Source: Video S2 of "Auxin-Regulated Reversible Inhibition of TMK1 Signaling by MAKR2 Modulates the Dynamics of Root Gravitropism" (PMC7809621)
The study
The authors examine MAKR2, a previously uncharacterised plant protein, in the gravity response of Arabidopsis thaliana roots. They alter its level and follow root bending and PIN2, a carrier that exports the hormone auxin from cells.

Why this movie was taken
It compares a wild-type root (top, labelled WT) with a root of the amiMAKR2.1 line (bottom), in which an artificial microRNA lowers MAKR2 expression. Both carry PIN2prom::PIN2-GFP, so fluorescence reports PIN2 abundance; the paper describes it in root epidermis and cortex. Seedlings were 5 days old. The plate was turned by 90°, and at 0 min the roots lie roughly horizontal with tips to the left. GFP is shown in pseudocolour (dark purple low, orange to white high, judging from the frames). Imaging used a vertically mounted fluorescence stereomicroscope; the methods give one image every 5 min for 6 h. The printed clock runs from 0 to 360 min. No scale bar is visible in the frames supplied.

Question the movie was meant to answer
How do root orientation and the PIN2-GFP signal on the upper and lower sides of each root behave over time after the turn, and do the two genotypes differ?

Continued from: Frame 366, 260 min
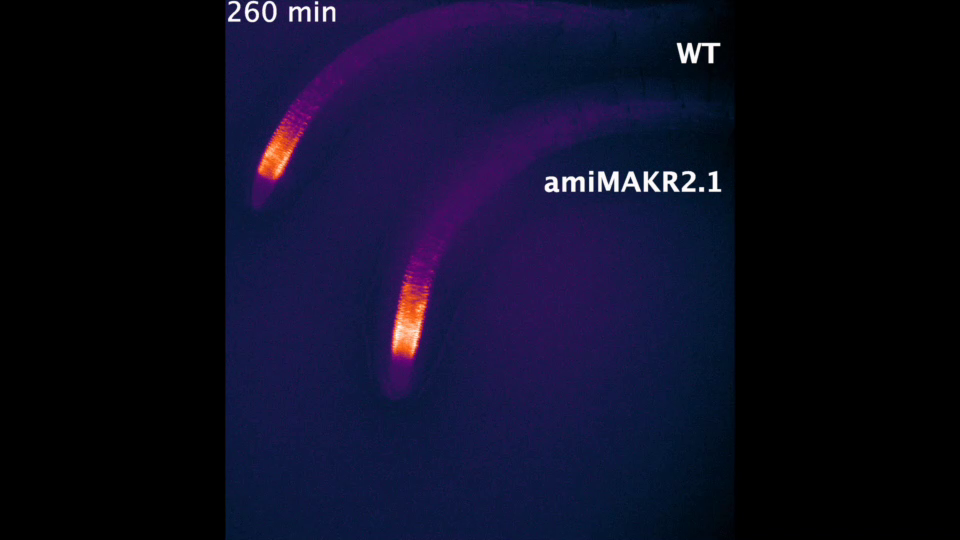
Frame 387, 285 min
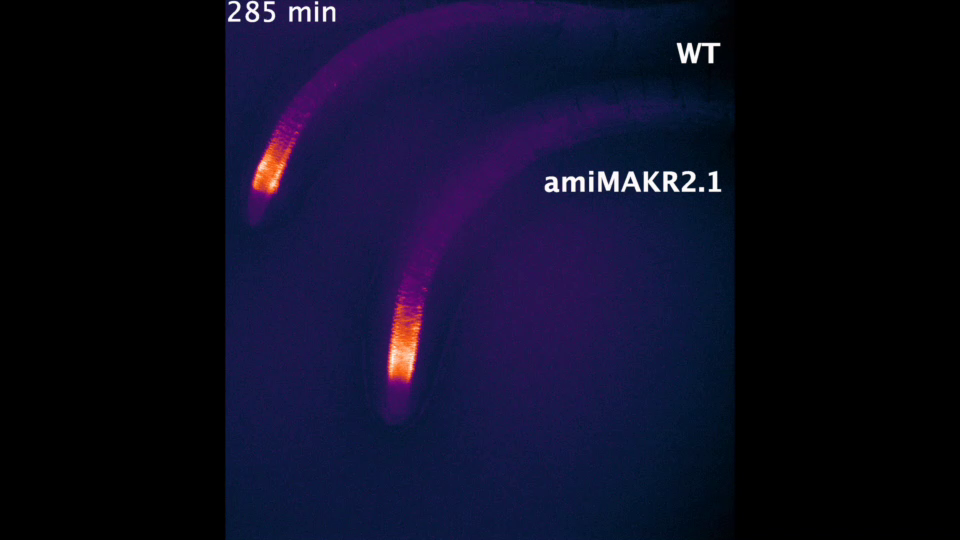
Both roots keep bending toward gravity while elongating. The WT PIN2-rich band steepens from about 64° to 70° below horizontal, and amiMAKR2.1 from about 79° to 83°, so WT continues to close the gap and its upper flank must still be outgrowing the lower. amiMAKR2.1 is now almost vertical, where little gravity stimulus should remain, so some of its last rotation may be residual.

The amiMAKR2.1 band advances about one and a half times as far as WT with no greater rotation, the clearest sign yet that it now elongates faster. The wider margin comes mainly from WT, which is lengthening about a fifth more slowly than before, while amiMAKR2.1 keeps its pace. Lower auxin restraint of cell expansion is one possible explanation for the difference, but root vigour is another.

WT PIN2-GFP brightens in patches, on the upper flank and at the tipward lower corner of the band, and the two sides are about equal overall. amiMAKR2.1 remains brightest tipward across both flanks. Late bending therefore proceeds without a whole-flank PIN2 difference.

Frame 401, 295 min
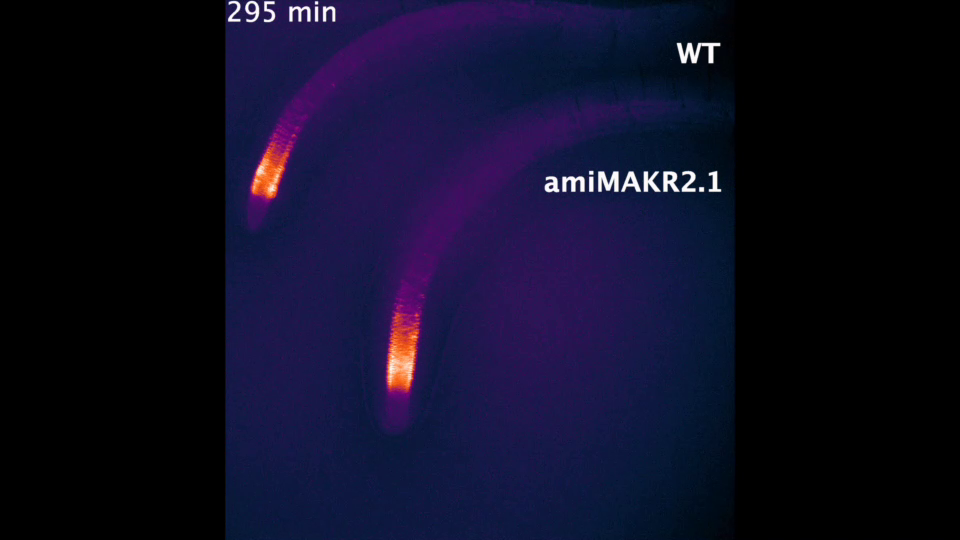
Both roots mainly elongate over these 10 minutes, and amiMAKR2.1 lengthens two to three times as far as WT, which makes an unusually short advance. The amiMAKR2.1 PIN2-rich band and tip move almost straight down. Each root adds only about 1° (WT to about 71° below horizontal, amiMAKR2.1 to about 84°), so a swinging tip cannot explain the margin. One short interval in one root per genotype still cannot tie faster growth to MAKR2.

In amiMAKR2.1, a bright speck on the lower flank behind the band moves less than the band itself. The tissue between them is therefore probably stretching, which places cell elongation at the rear of the PIN2-rich zone and in the striped region.

The WT band has bright patches near both flanks and amiMAKR2.1 still peaks tipward across its width, so PIN2 abundance shows no lower-side bias that would indicate a renewed auxin asymmetry in either root.

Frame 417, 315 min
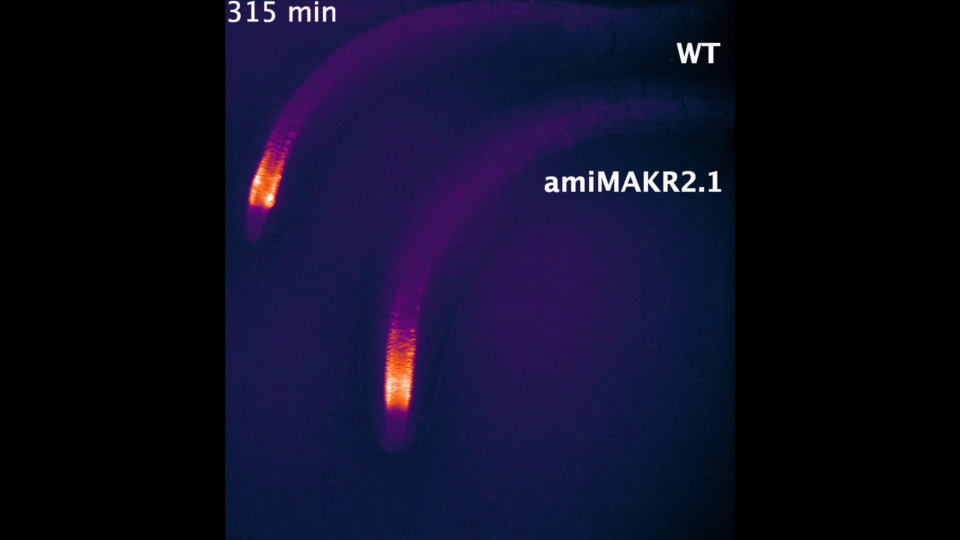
Both roots keep elongating, and WT is still turning while amiMAKR2.1 has nearly finished. The WT PIN2-rich band steepens from about 71° to 75° below horizontal. amiMAKR2.1 gains about 3°, to roughly 86°, near vertical where little gravity stimulus should remain and the flanks are probably elongating almost equally.

The amiMAKR2.1 tip advances about one and a half times as far as WT, or slightly more, so the larger margin at 295 min was probably a short-interval overestimate. Its lower-flank speck again lags the band, supporting continued cell elongation between them.

In WT, a bright PIN2-GFP patch at the tipward end of the lower flank becomes more distinct and persists from about 310 min. It is local, and the upper flank stays labelled, so rolling could explain it as well as renewed PIN2 retention. In amiMAKR2.1, PIN2 remains tipward; the upper flank is if anything slightly the brighter, so it shows no lower-side bias.

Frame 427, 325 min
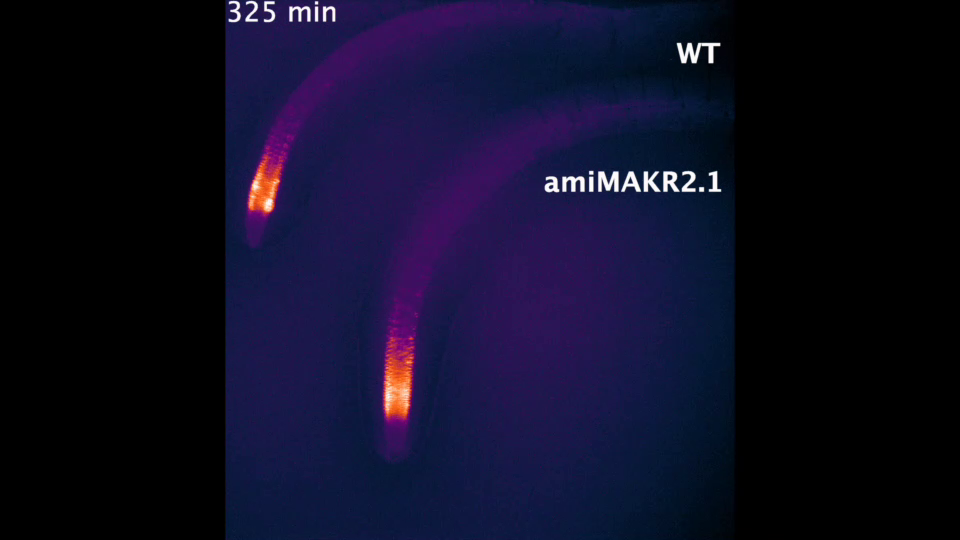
Both roots now mainly elongate, while WT still turns slowly. The WT PIN2-rich band steepens from about 75° to 77° below horizontal, so its upper flank is still slightly outgrowing the lower. amiMAKR2.1 gains less than 1° at about 87°, so growth on its two flanks is probably almost balanced. The amiMAKR2.1 band and tip advance roughly one and a half to two times as far as WT, again without a swing to explain it. Its specks on the lower flank trail the band, as expected if the cells between them are still elongating.

In WT, the PIN2-GFP patch at the tipward end of the lower flank persists and brightens slightly, moving forward with the band. A second bright patch remains farther back on the upper flank, so this is not a lower-side bias along the whole band. Local PIN2 retention or slight rolling could explain it. In amiMAKR2.1, PIN2 still peaks tipward across both flanks.

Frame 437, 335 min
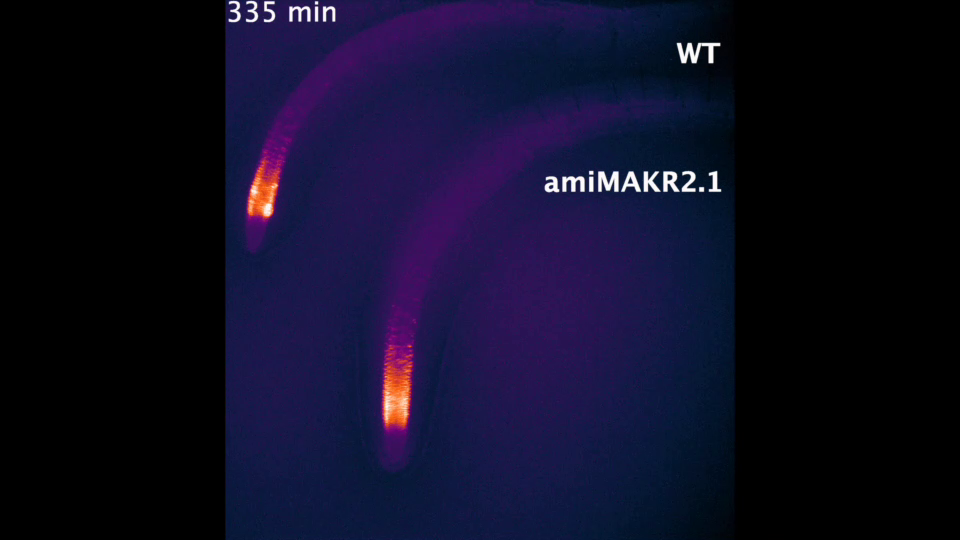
Both roots still mainly elongate. WT keeps turning slowly, from about 77° to 79° below horizontal, while amiMAKR2.1 at nearly 88° adds only about half a degree. This fits nearly balanced flank growth near vertical in amiMAKR2.1 and a small remaining difference in WT. The amiMAKR2.1 band and tip again advance about one and a half times as far as WT.

In amiMAKR2.1, most of the PIN2-rich band moves as fast as its tipward edge, but tissue at the rear of the band, marked by transverse stripes that are probably rows of PIN2-labelled end walls, moves about a tenth less, and tissue farther back about a fifth less. Cells are therefore probably lengthening mainly at the rear of the PIN2-rich zone and behind it, with little elongation in the tipward band, as expected for a meristem.

The WT lower-flank PIN2-GFP patch persists and travels with the band, as expected if it belongs to a fixed group of cells. The upper flank stays labelled, and amiMAKR2.1 shows no lower-side bias, so neither root gains a whole-flank asymmetry.

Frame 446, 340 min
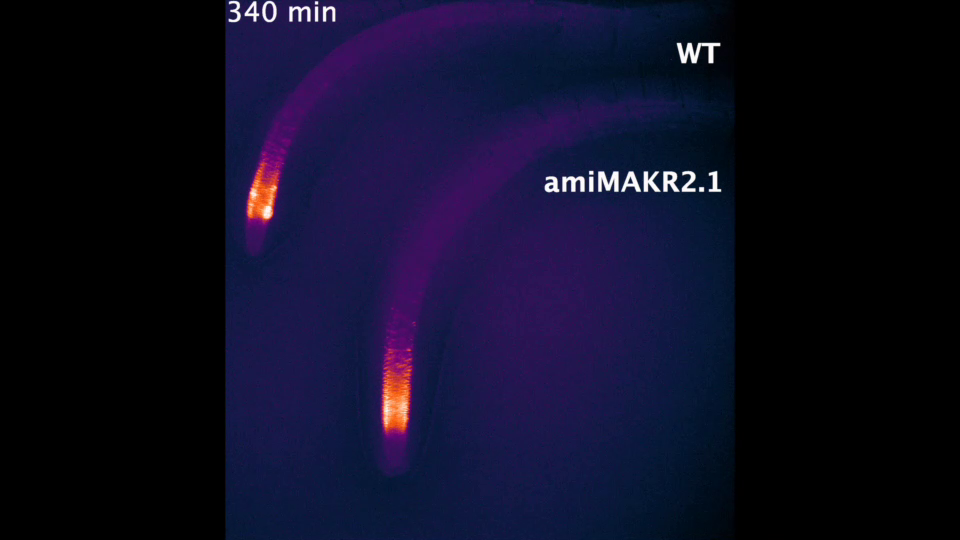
Both roots simply keep elongating over these 5 minutes, with WT adding about 1° of bend to reach about 80° below horizontal and amiMAKR2.1 holding near 88°. The amiMAKR2.1 tip and band again advance about one and a half times as far as WT, almost straight down. The specks in older tissue behind its band move slightly less than the band's tipward edge. This fits cell lengthening between them, although the margin is small over one step.

In WT, the PIN2-GFP patch at the tipward end of the lower flank moves forward with the band and looks more compact and distinct. That suggests a small group of cells with locally high PIN2, or cells turned into better view, and not retention along the whole lower flank, because the upper flank stays brightly labelled. PIN2 in amiMAKR2.1 still spans both flanks, slightly brighter on the former upper side, so its near-vertical growth shows no lower-side bias.

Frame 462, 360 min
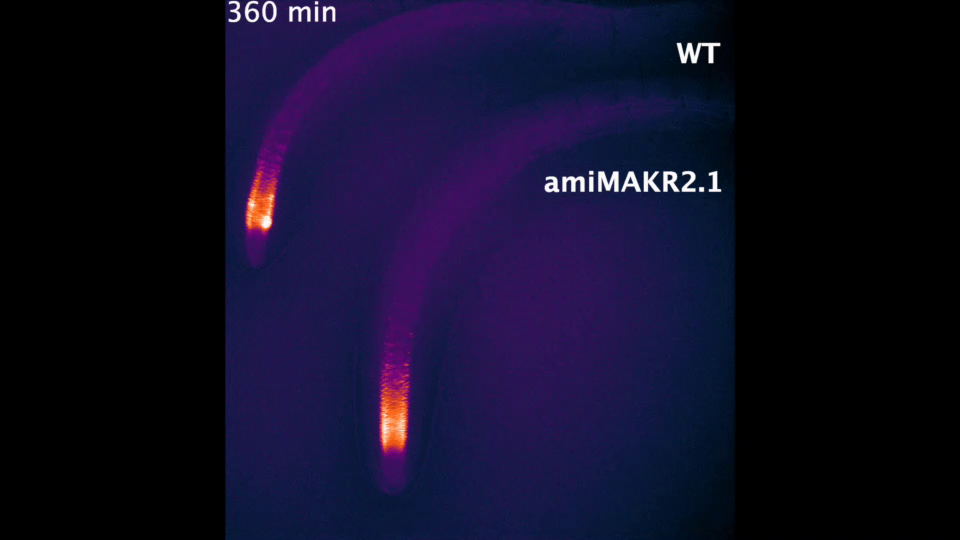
Both roots end the 6 h close to vertical and still elongating, with WT having almost caught up in angle. The WT PIN2-rich band steepens from about 80° to 83° below horizontal. amiMAKR2.1 gains about 1° and is within a degree or two of vertical, so its flanks are probably growing almost equally. Its tip advances over one and a half times as far as WT.

In amiMAKR2.1, specks behind the band advance least, stripes of probable end walls at its rear more, and the band's tipward edge most. The lag is about a tenth at the rear of the band and a fifth behind it. This graded stretching supports cell elongation at the rear of the PIN2 zone and behind it.

The compact WT lower-flank patch still travels with its band, and PIN2 spans both flanks in both roots, slightly brighter on the former upper side in amiMAKR2.1. Overall, amiMAKR2.1 bent earlier without lower-side PIN2 enrichment, whereas the WT bias was partial and transient. Reduced MAKR2 may speed bending, but one root per genotype cannot establish that.

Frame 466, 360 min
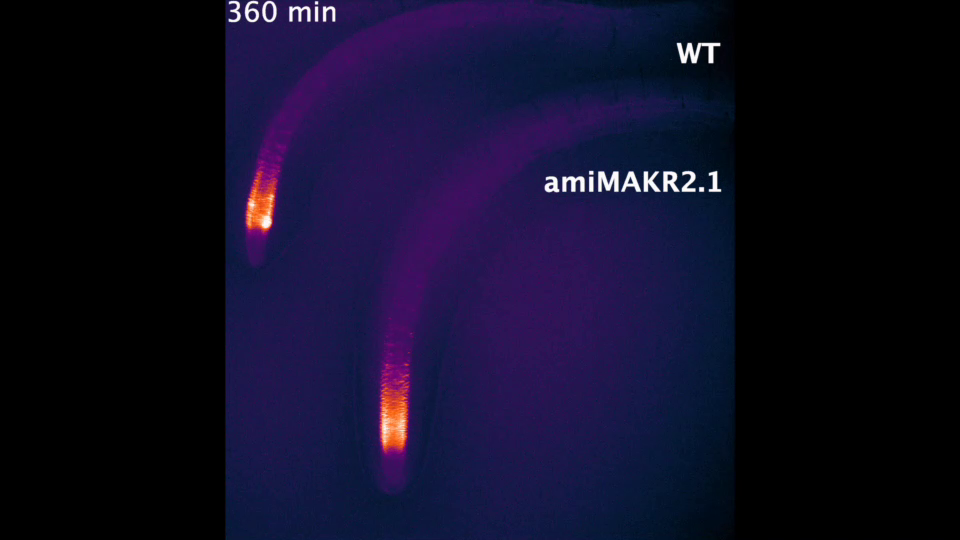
Neither root changes here, and the clock stays at 360 min, so this is almost certainly the final time point held on screen. The stillness says nothing about growth or bending having stopped: both roots were still elongating up to this point. Both tips, both PIN2-rich bands, the amiMAKR2.1 end-wall stripe and the compact WT lower-flank patch all keep their positions, and only faint background flicker differs.

The end state therefore stands as described: amiMAKR2.1 is essentially vertical and WT about 7° short of it, with PIN2-GFP on both flanks of each root. Whether WT would have closed that last gap, or settled at a slightly slanted angle, cannot be told from this movie.

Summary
A root turned sideways senses gravity in its cap. From other work, sedimenting statoliths redirect auxin downward, PIN2 carries it shootward through outer tissues, and high auxin on the lower flank restrains cell elongation so that the root bends down. In this movie both roots did bend, through the dimmer, striped tissue behind the PIN2-rich band where cells are probably elongating. amiMAKR2.1 turned from the first 10 min and WT from about 15-20 min, at half the rate or a little more. At 120 min the bands lay about 46° (amiMAKR2.1) and 33° (WT) below horizontal. The gap peaked at about 19° near 165 min, then narrowed as amiMAKR2.1 slowed toward vertical while WT kept turning without a pause: 72° and 55° at 215 min, 89° and 83° at 360 min. WT PIN2-GFP became biased to the lower flank from about 90 min, as the upper flank dimmed and the lower brightened. This bias peaked at 120-135 min and was largely gone by 200 min. amiMAKR2.1 gained no lower-side bias. Both were still elongating at the end.

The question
The movie answers partly. Orientation is clear: amiMAKR2.1 starts slightly shallower, leads from about 30 min (45, 120 and 245 min), and WT nearly catches up by 360 min. PIN2-GFP differs too. WT shows a partial, transient lower-side bias (clear at 115 and 120 min, half gone by about 170 min), while amiMAKR2.1 flanks stay equal and end slightly brighter on the former upper side. Only a minority of its signal reached the display ceiling, and none after about 230 min, so a bias as large as that in WT would have shown; rolling could still mimic one in WT. Stronger bending thus did not need visible PIN2 asymmetry. Other work also found bending without a PIN2 gradient, and its model predicts that equal PIN2 on both sides steepens the auxin difference (PMC6892858), which would fit faster turning here. One root per genotype cannot show that MAKR2 is the cause. In the paper's companion movie another WT root did not start turning down until about 100 min and was only about 8° below horizontal at 120 min, a larger difference from this WT root than that between the genotypes here.

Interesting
1. The amiMAKR2.1 band advances about a fifth farther than WT by 120 min and over one and a half times as far from 245 to 360 min, mainly because WT slows after about 260 min. MAKR2 might influence elongation as well as bending. Confidence is high for these roots, low for genotype. Test: growth rates of many vertical and turned roots, with rescue.

2. PIN2 bias and bending come in different orders. Here WT turns before its bias appears (45 and 115 min). In the companion movie, a weaker lower lean is present in the WT root by 50 min, before it turns down, and appears in a MAKR2-overexpressing root that does not bend down. A lower-side PIN2 lean may be neither necessary nor sufficient for bending. Confidence is moderate here, low for the weak leans in the companion, where signal fades. Test: confocal imaging of PIN2 per membrane on each flank in many roots, aligned to bending onset.

3. WT turns fastest while its PIN2 bias fades (170-215 min), and goes on from about 50° to 83° afterwards. The auxin difference is reported to vanish about 50° from vertical (PMC7601833), so a residual growth response, or a small remaining auxin difference, could drive this. Confidence is moderate that visible bias and bending separate, low on mechanism. Test: image a ratiometric auxin reporter with PIN2, and measure elongation on each flank.

